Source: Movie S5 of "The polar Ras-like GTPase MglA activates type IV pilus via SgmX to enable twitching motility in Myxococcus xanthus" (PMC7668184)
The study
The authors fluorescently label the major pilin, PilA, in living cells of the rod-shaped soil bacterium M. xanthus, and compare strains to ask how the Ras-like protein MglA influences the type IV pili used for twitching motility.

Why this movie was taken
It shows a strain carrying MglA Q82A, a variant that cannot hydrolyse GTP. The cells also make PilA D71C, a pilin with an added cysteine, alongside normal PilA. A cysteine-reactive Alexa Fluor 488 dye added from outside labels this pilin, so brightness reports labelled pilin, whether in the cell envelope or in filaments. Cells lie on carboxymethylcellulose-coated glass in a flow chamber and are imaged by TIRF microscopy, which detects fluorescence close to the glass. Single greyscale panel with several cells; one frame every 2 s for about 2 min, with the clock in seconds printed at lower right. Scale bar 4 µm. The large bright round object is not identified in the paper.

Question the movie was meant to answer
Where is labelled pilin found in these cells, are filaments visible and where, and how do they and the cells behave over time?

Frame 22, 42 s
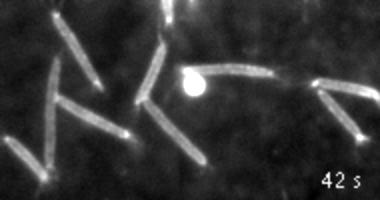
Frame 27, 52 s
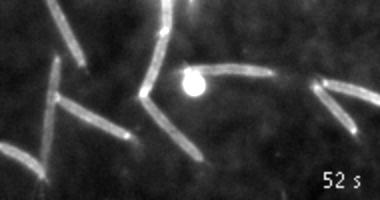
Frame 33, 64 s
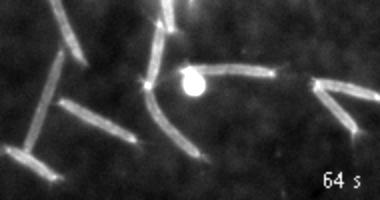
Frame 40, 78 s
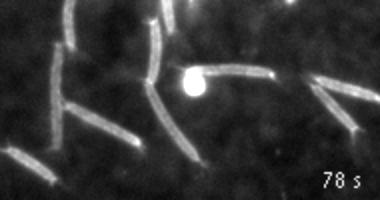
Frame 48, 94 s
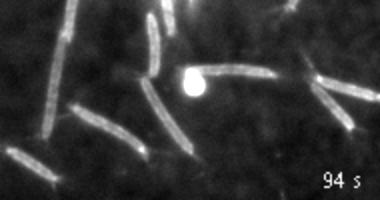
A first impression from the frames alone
Two poles meet, stay in register and move together for about 40 s. At 42-46 s the lower central rod's pole lies against the short rod's flank, near that cell's lower pole, and two polar spots are separable. By 50 s the spots coincide in one very bright joint. As the short rod moves up, the other pole follows and its cell bows, so the joint bears load. The joint stays bright to about 66 s, then dims, and the poles part by 92-94 s. Ordinary crowding would let poles slide past each other; here they look latched. Tangled or mutually attached pili, or sticky envelope material, could be responsible. The extra brightness may be just two overlapping spots.

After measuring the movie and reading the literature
Two piliated cells briefly travel tip to tip
In one encounter, two bacteria that pull themselves along with hair-like pili met side-on, slid until their tips lined up, moved together for about 12 seconds and later slid apart; whether the tips stuck together was not tested.

The tests that would show a latch (two dyes, motile controls without pili or polysaccharide, many encounters) cannot be run on these movies. What follows is one measured encounter.

Myxococcus cells with pili at both ends pull themselves over coated glass. The first reader saw two cells meet end to end, stay latched about 40 s and bend under load. The encounter is real, but shorter and less lock-like.

The lower cell arrives against the side of the short cell. Filaments run from its tip towards that side in frames 8-14, though their attachment is unresolved, and by frames 15-16 (28-30 s) the tip is on the flank. For 16 s the short cell climbs 1.29 µm while the lower tip follows 0.35 µm: they slide. Then the tips coincide (within 0.26 µm, frames 25-38, 26 s). Only for the first 12 s do they travel together: the short cell's far end rises 1.65 µm, the joint 1.29 µm. The joint then stands still; from frame 39 the tips slide past each other and part near frame 47.

For coupling: sliding turns into matched motion at register; the bow grows from 0.33 to 1.22 µm; the lower tip shifts 0.47 µm towards the short cell's axis, with no clear filament of its own pulling that way. Against a latch: the same cell bowed 0.74 µm in the same direction with the tips 2.9 µm apart, and the bow halved by frame 38 while the tips were still together. Of five tip-to-tip encounters seen by eye in this movie, only this one shows clear co-travel in register.

Brightness does not help a latch. Summing the separated tips, with clipping, predicts 22,245±760 units; the joint measures 19,800-22,000. Saturation could hide a small excess.

Nor is the duration special. A second pair here keeps its tips within 0.35-1.55 µm for 76 s, wandering. In S10, two pilus-less, immobile cells appear to touch for all 118 s; they do not test coupling. S13 shows a mobile tip-to-flank contact of about a minute. No tip-to-tip co-travel was seen in the four pilin movies sampled.

I favour ordinary twitching (about 65%): cells pull on neighbours and surface, cross paths and separate as the lower cell moves up-left, where filaments are visible. Brief tip adhesion (about 28%) is not excluded. The cause is inferred, not tested.

The paper does not discuss these contacts; its Fig. 4G cartoon has pili reaching a neighbour's pole. Pulling on neighbours' polysaccharide is established, and end-to-end forces through pili or pole adhesion have been modelled (as cited). Interest is low.

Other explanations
1. Transient load-bearing pole-pole adhesion (tangled pili, polysaccharide or envelope), about 28%. For: matched motion in frames 25-31, bow growth, rightward shift towards the neighbour's axis. Against: flank sliding just before; bow halves (1.13 to 0.53 µm, frames 34-38) while in register; gradual slide-apart; no excess pilin seen; clear co-travel in only 1 of 5 tip encounters by eye. The right pair stays close (0.35-1.55 µm) for 76 s, but its separation wanders: proximity, not a lock.
2. Passive steric catching or 2D overlap alone, about 6%. For: a pilus-less S10 pair stays in apparent contact for 118 s, so lasting contact needs no pili. Against: passive contact would not obviously draw a tip 1.3 µm upward. S10 cells do not move, so they do not test coupling.
3. Outer-membrane junction or tube as in PMC3721248, about 1%. No tube is seen on parting; no membrane marker.
4. Display, saturation or drift artefact: not the cause of the motion; clipping limits the brightness test.

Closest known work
Nearest opened: PMC4550276 (passages). It reports that a model by Janulevicius et al. needed active forces between ends of leading and lagging cells, attributed to leading-pole pili on the other cell or adhesion between cell poles. Same idea; differs in being simulation. That model is probably PMC4415783 (search result only, not opened). PMC3016331 (opened, passages): pili bind EPS on an adjacent cell or surface and trigger pulling. Same mechanism; no labelled pole joint. PMC3158785 (opened, passages): near neighbours regain S-motility; argues shed EPS is the usual anchor. PMC4014417 (opened, passages): collisions and bending in cell pairs; gliding, no pilus label. PMC3721248 (opened, passages): contact-dependent outer-membrane fusion and tubes; no pilus label. Left as new: one pilin-labelled example with the slide, register, co-travel, slide-apart sequence; no new mechanism.

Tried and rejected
Excess pilin in the joint: not seen against a sum of separated poles, within the clipping limit. Bow as proof of load: insufficient, since the cell bows without contact, although less (0.74 against 1.22 µm). Unusual dwell: not supported; another pair here stays close 76 s and a pilus-less S10 pair appears to touch for 118 s. Drift, frame repeats, bleaching: none obvious. Could not be run: ΔpilA or polysaccharide-deficient motile controls, two-colour labels, dwell-time statistics.

